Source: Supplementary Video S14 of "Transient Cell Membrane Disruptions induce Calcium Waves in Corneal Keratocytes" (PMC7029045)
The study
The authors use a multiphoton laser to make a small tear in the membrane of a single corneal stromal cell (keratocyte), in culture or in donated human corneal tissue, and image calcium in the field under different drugs and bathing media.

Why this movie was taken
It belongs to the tests of intracellular calcium stores in tissue. A piece of ex vivo human corneal rim, loaded with the calcium dye Cal-520-AM (green, brighter when calcium rises), is bathed in DMEM with thapsigargin (1 µM, 1 h), which inhibits the sarco/endoplasmic reticulum calcium pump. A separate movie shows the DMEM control. Single panel, 20x objective, one thin confocal plane (about 1.8 µm), stated as 50 scans at 1 per second. In tissue, the 820 nm laser pulse was repeated after every 3 scans. The red arrow points to the targeted (source) cell; the white circle is an authors' mark used for a distance measurement. No clock or scale bar is visible.

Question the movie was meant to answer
With thapsigargin present, does the calcium signal change in the targeted cell or elsewhere in the field after laser wounding, and if so, where and when?

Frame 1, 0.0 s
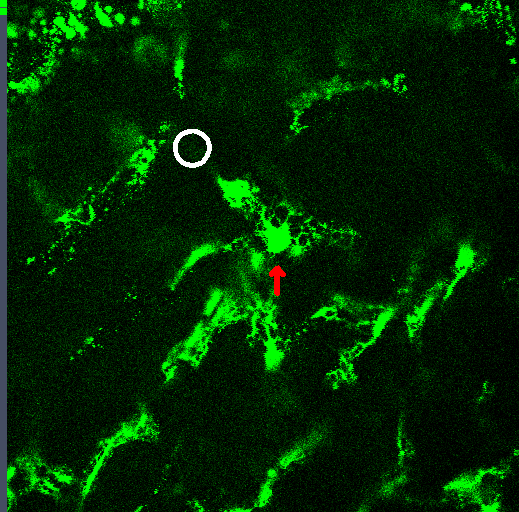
Keratocytes, the resident cells of the corneal stroma, lie between collagen lamellae and reach toward one another with thin branching processes; in other work these contacts carry gap junctions. The targeted cell shows this form, with a compact body and arms extending toward neighbours, though one thin optical plane cannot show which cells actually touch.

At rest, a keratocyte keeps cytosolic calcium low by pumping it out across the plasma membrane and into the endoplasmic reticulum through SERCA. A membrane tear would let calcium flood in from the DMEM. Neighbours could then respond to released ATP or to messengers passing through junctions, often by IP3-triggered store release. An hour of thapsigargin should have let those stores leak empty, so the experiment asks which signals survive without them.

Cal-520 is already bright and unevenly distributed before any change can be judged. The targeted body is near saturation, so a further rise there could be hidden. Round dye-poor spaces in its processes are probably vacuoles or swollen organelles, perhaps reflecting drug or explant stress. The brightness could mean raised calcium from store-operated entry, but heavy dye loading or dye trapped in organelles would look similar. No wound response can be identified yet.

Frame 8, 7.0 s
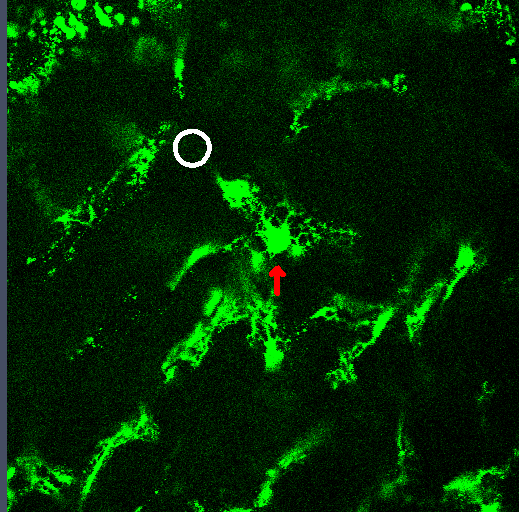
The keratocyte network shows no calcium wave by 7 s. The targeted body stays bright, and the nearby processes keep their Cal-520 signal and branching form. The dimmer keratocytes are the better witnesses, because their dye still has room to brighten, and they stay steady too.

If pulses followed every third scan from the start, two or three would have been delivered by now. The only possible trace of a hit is a gain of about a tenth in the body's unsaturated rim beside the arrow in the 7 s scan, too small to call a response from one scan. The membrane may not yet be torn, or it may have resealed after a small calcium entry partly hidden by near-saturated dye. The source cell also keeps its dye, with no haze around it, which argues against a large, lasting rupture.

Quiet neighbours would fit stores emptied by thapsigargin, but without a confirmed wound their silence does not yet test that. The steady brightness also suggests a stable baseline, whether from raised calcium or heavy dye loading.

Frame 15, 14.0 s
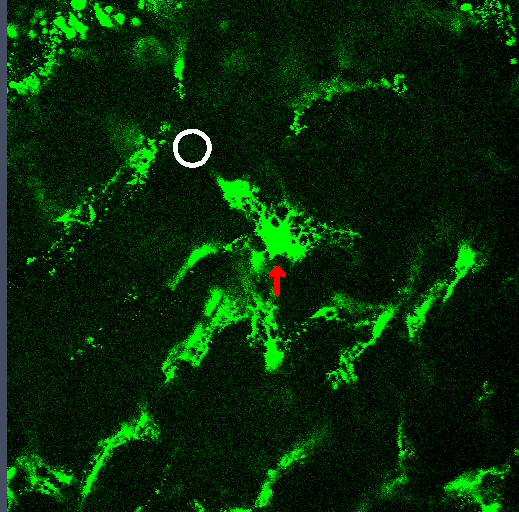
The targeted keratocyte now gives its first clear calcium rises, and they come as two steps, at 10 s and 13 s, with little change between. At 10 s Cal-520 brightens along the body's margin beside the arrow. At 13 s a ring of cytoplasm all round the body brightens, filling the gap to the adjoining lobe and thickening the strands between dye-poor spaces. Saturation hides any rise in the body's centre.

The three-scan spacing matches the laser pulses, so each step probably follows a pulse that lets in a little calcium from the DMEM, since thapsigargin should have left little to release from the ER. The start on the side facing the arrow suits entry there. The interval containing the pulse may also last longer than the nominal second, which would gather more change into it. Local swelling or focus shift is less likely, because the tissue stays in register and other cells hold their shape.

The neighbours stay steady, including the closest processes. That fits store-dependent spread being blocked, though only about 4 s have passed and the DMEM control is needed for comparison.

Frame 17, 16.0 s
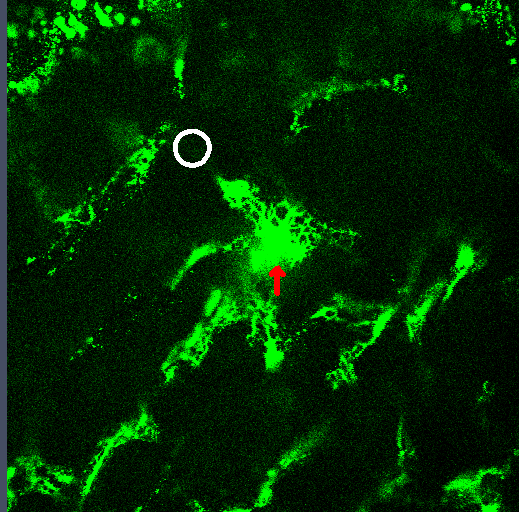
The targeted keratocyte now shows an abrupt calcium rise that looks like a substantial membrane tear. After little change from 14 to 15 s, Cal-520 in the unsaturated rim of the body nearly doubles in the 16 s scan, and the dark gap to the small lobe beside the arrow fills completely. This is the third step at three-scan spacing, after 10 and 13 s, and by far the largest, so repeated pulses probably ended by opening a larger hole to DMEM calcium.

The rise surrounds the whole body but is strongest on the side facing the arrow. There the new signal has a soft edge and spills over spaces that held little dye, and a faint haze appears around the cell for the first time. The haze could be calcium-filled cytoplasm just above or below the plane, or Cal-520 leaking through the tear and lighting up in calcium-rich medium. The largest dye-poor space across the body stays partly dark, though the bright cytoplasm narrows it.

Neighbouring processes have not clearly brightened, but a second or less is too short to judge whether thapsigargin blocks spread.

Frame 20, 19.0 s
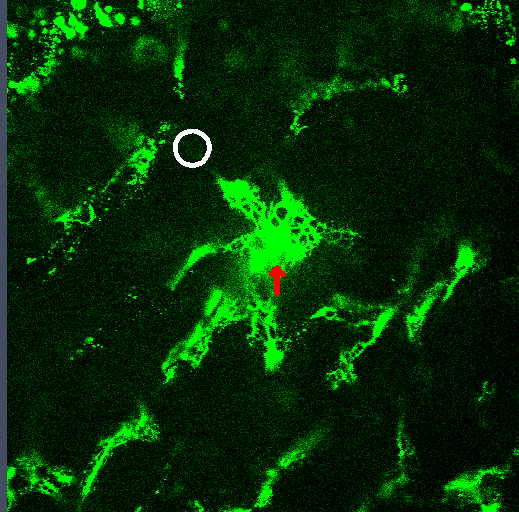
The wounded keratocyte's response now spreads through its own body and into an arm, again in a jump. From 16 to 18 s the signal creeps up only slightly. In the 19 s scan, three scans after the large step, Cal-520 brightens in a band around the body's outer cytoplasm, and the base of a process opposite the arrow fills to more than twice its brightness one scan before. This pointed extension was already present as a dim trace at rest, so filling explains it better than growth. Calcium entering at another pulse and diffusing outward would produce this without store release.

The bright cytoplasm closes in on the dye-poor spaces, so they appear smaller. Cytoplasmic swelling, or glow from cytoplasm above and below, could do this; nothing suggests that the spaces themselves swell.

Near the presumed wound, signal dips slightly while the haze outside the cell grows and reaches farther. That suits Cal-520 leaking through the tear, although calcium removal or shape change could add to the dip.

Neighbouring processes remain steady about 3 s after the abrupt rise. That fits blocked store-dependent spread, but a delayed response is still possible.

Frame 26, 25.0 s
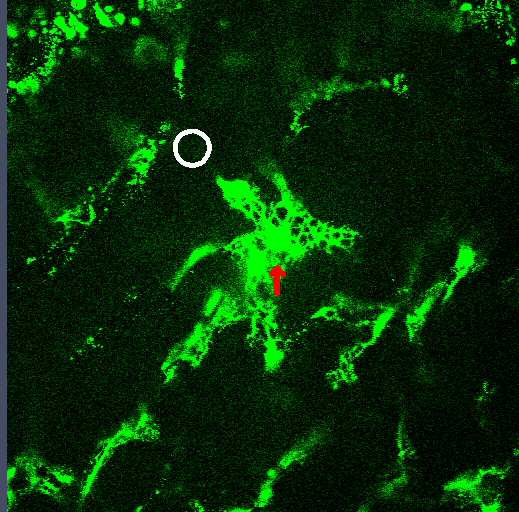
The wounded keratocyte's signal now fills its arms in steps at 22 and 25 s, while the body around the wound begins to lose it. A side process that was a thin, dim strand until 21 s gains Cal-520 sharply in the 22 s scan and is a broad, foamy arm by 25 s. The pointed extension opposite the arrow fills farther out in the same two scans, and strands leading from the body toward the processes below brighten too. The advance along the extension shortens from step to step, which suits diffusion better than a store-driven wave that renews itself, though swelling may broaden the arms.

Meanwhile the body's unsaturated rim has lost about a fifth of its gain, and the flank by the arrow thins. The haze outside the cell peaks near the body at about 19 s and later farther away. Such a delay suits dye diffusing out through the tear, since optical glow would brighten everywhere at once. Brightness therefore no longer reports calcium alone.

Surrounding keratocytes stay steady about 9 s after the abrupt rise, apart from a few percent where the haze lies over them. That fits blocked store-dependent spread, but the DMEM control must show that neighbours normally respond by now.

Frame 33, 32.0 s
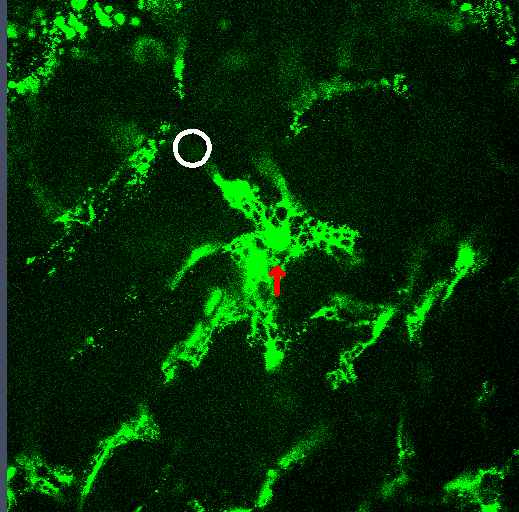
The wounded keratocyte's signal keeps moving outward in small steps at 28 and 31 s, while it drains from the body. The foamy side arm gains toward its end and shows a dim fringe beneath. In the lobed arm pointing toward the authors' mark, the tip brightens at 28 s and a narrow neck beyond it roughly doubles in brightness by 31 s. This is a different arm from the pointed extension opposite the arrow. That extension now fades at its base as its blurred outer end brightens to about 29 s, so its signal has shifted outward.

Gain at the ends with loss near the centre suits calcium and dye spreading from the body into its processes. The body's core still saturates, but its measurable rim has lost over two-fifths of its gain by 32 s. Plasma membrane pumps could lower calcium even with SERCA blocked; dye loss through the tear, spreading into the arms or a change of shape would look similar.

Nearby keratocytes still show no distinct brightening about 16 s after the abrupt rise, and the tissue stays in register. The response remains confined to the source cell and its attached arms, as expected if wider spread needs store release.

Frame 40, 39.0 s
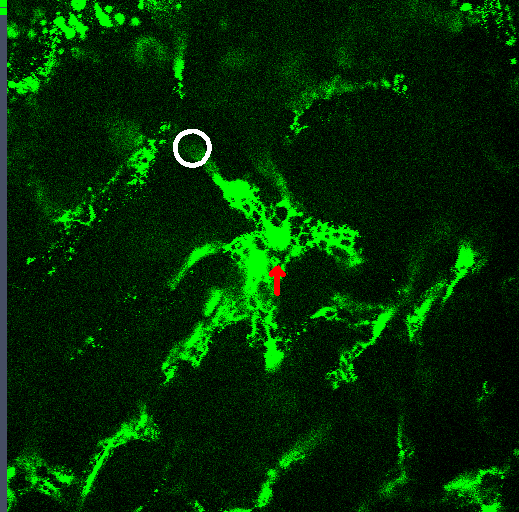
The wounded keratocyte shows no second whole-cell calcium burst, but two more steps, at 34 and 37 s, carry signal to the ends of its arms. Beyond the lobed arm, the narrow neck levels off and a soft signal inside the authors' mark begins to rise at about 34 s, nearly doubling from rest by 39 s. Neck first and then mark is the order expected for something travelling along the process. A faint trace of the neck was present at rest, so an existing process is probably filling. The fringe under the foamy side arm sharpens into a bright end over the same steps.

The extension opposite the arrow fades along most of its length, and the body's rim has now lost about half of its gain. The core remains saturated, so its calcium cannot be read, but the cell as a whole is no longer holding its peak. Calcium extrusion, dye loss and spread into the arms could all contribute.

Distant keratocytes change by about a tenth or less, so focus drift alone explains the arm gains poorly. No separate neighbour brightens distinctly about 23 s after the abrupt rise. This fits spread needing filled stores, but only the DMEM control can show that thapsigargin is the cause.

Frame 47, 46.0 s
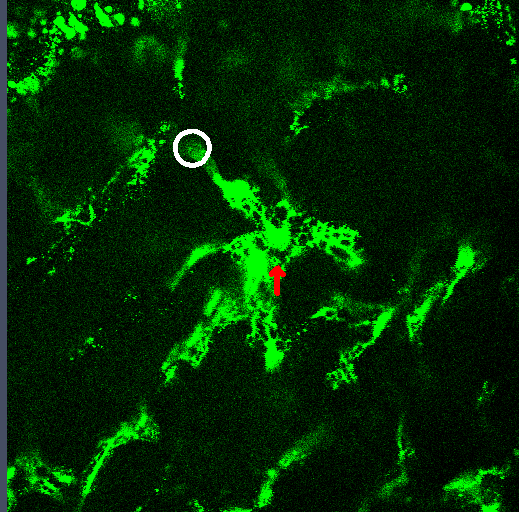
The wounded keratocyte's signal is still reaching the far end of its lobed arm as its body slowly loses brightness. The soft patch inside the authors' mark, already visible at 39 s, gains in steps at 40, 43 and 46 s to about three times its resting level. The neck behind it stays level, and the bright end beneath the foamy side arm also rises. The extension opposite the arrow continues to fade.

The lobed arm filled first, then its neck and now the patch, each more slowly than the last. That order suits calcium, or calcium-bound dye, diffusing along a process about 30 s after the abrupt rise without store release. The patch may be the cell's own out-of-focus process end, or a neighbour's process receiving calcium or a messenger through a contact, since this plane cannot show a boundary. Focus drift is less likely, because separate cells do not make matching gains, though a shape change of this arm could add brightness.

The keratocyte just beyond the mark changes by only a few percent, and the others remain steady. Any spread is therefore slow and local, consistent with depleted stores failing to relay it, pending the DMEM control.

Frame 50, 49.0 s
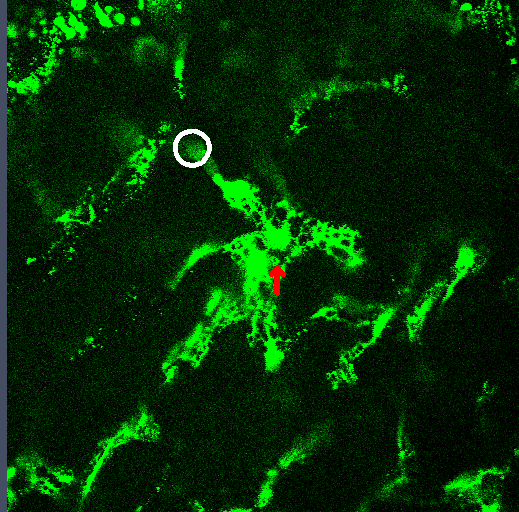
The wounded keratocyte ends the movie with signal held in its arms but much reduced around its body. No new burst appears from 46 to 49 s, although another pulse was due. The core still saturates, yet the bright central area is back to about its resting size and the measurable rim has lost about two-thirds of its gain. Extrusion across the plasma membrane could lower calcium without SERCA; dye loss, dilution into the arms or shape change could do the same. Much dye clearly remains about 33 s after the abrupt rise, which argues against complete lysis, but the fading haze outside the cell suggests that some leaked through the tear.

The soft patch inside the authors' mark stays near its 46 s level, about three times rest and still joined by the dim neck. The authors use this mark for the farthest affected cell. The patch could belong to a contacted neighbour or to the source cell's own process, and nothing beyond it responds.

No clearly separate keratocyte brightens distinctly, so the clear response stayed in the source cell and its attached arms. This movie alone cannot show whether thapsigargin is the reason.

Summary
Corneal keratocytes keep cytosolic calcium low by pumping it out and into the ER. A membrane tear lets calcium in, and neighbours can then respond; in MDCK cells wounding makes neighbours release stored calcium through purinergic signalling (PMC5769656). Here thapsigargin should have emptied those stores. The targeted cell, already bright with Cal-520, brightened in steps three scans apart, matching the repeated pulses: weakly beside the arrow at 10 s, around the body at 13 s, and strongly at 16 s, probably as DMEM calcium entered through a larger tear. Further steps carried signal into an extension (19 to 28 s), a foamy side arm (22 s onward) and a lobed arm, whose neck filled from 28 s and whose far end, inside the authors' mark, rose from about 34 s to three times rest by 46 s. The slowing advance suits diffusion. Meanwhile the body's rim lost about two-thirds of its gain, and a haze spread outward from the cell, probably leaked dye. Clearly separate keratocytes stayed steady.

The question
Mostly answered for where and when. With thapsigargin present, the targeted cell's signal increases at 10, 13 and especially 16 s, then moves into its arms from 19 s. Its arms mostly hold the signal to 49 s, except for the fading extension, but the body's measurable rim falls after about 20 s. Saturation hides the core, and dye loss mixes with calcium. Elsewhere, no clearly separate keratocyte brightens distinctly. The farthest response is the patch in the mark (34 to 49 s), which the authors count as the farthest affected cell but which joins the source cell by a neck. In the authors' DMEM control movie (S13), a separate cell about 1.4 times farther from its arrow in the image nearly doubled by 19 s, as the source began to respond. This is the direction expected if thapsigargin limits spread, but one movie of each cannot establish it.

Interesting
1. Nearly every gain falls in the scan after an expected pulse. Each pulse may admit more calcium, or the pulse interval may last longer than the nominal second and gather ordinary diffusion into it. Confidence in the rhythm is high; in its cause, low. Test with true scan times and a single pulse.

2. The haze peaks near the body at about 19 s and progressively later farther away, to about 28 s or beyond. Leaked Cal-520 diffusing in calcium-rich medium would do this, and a fainter haze also forms in the DMEM control. Confidence is moderate. The later fall in the cell body may therefore be dye loss as much as calcium clearance. Test with an impermeant bath dye, a calcium-insensitive cell dye and lower detector gain.

3. The wounded cell's dye-poor spaces do not visibly enlarge: the largest appears to shrink by about 70% as the cytoplasm brightens, then mostly reopens. They could be vacuoles or swollen ER present before wounding. Confidence that they predate the wound is high; in their identity, low. Test with ER and membrane dyes, z-stacks and unwounded thapsigargin controls.

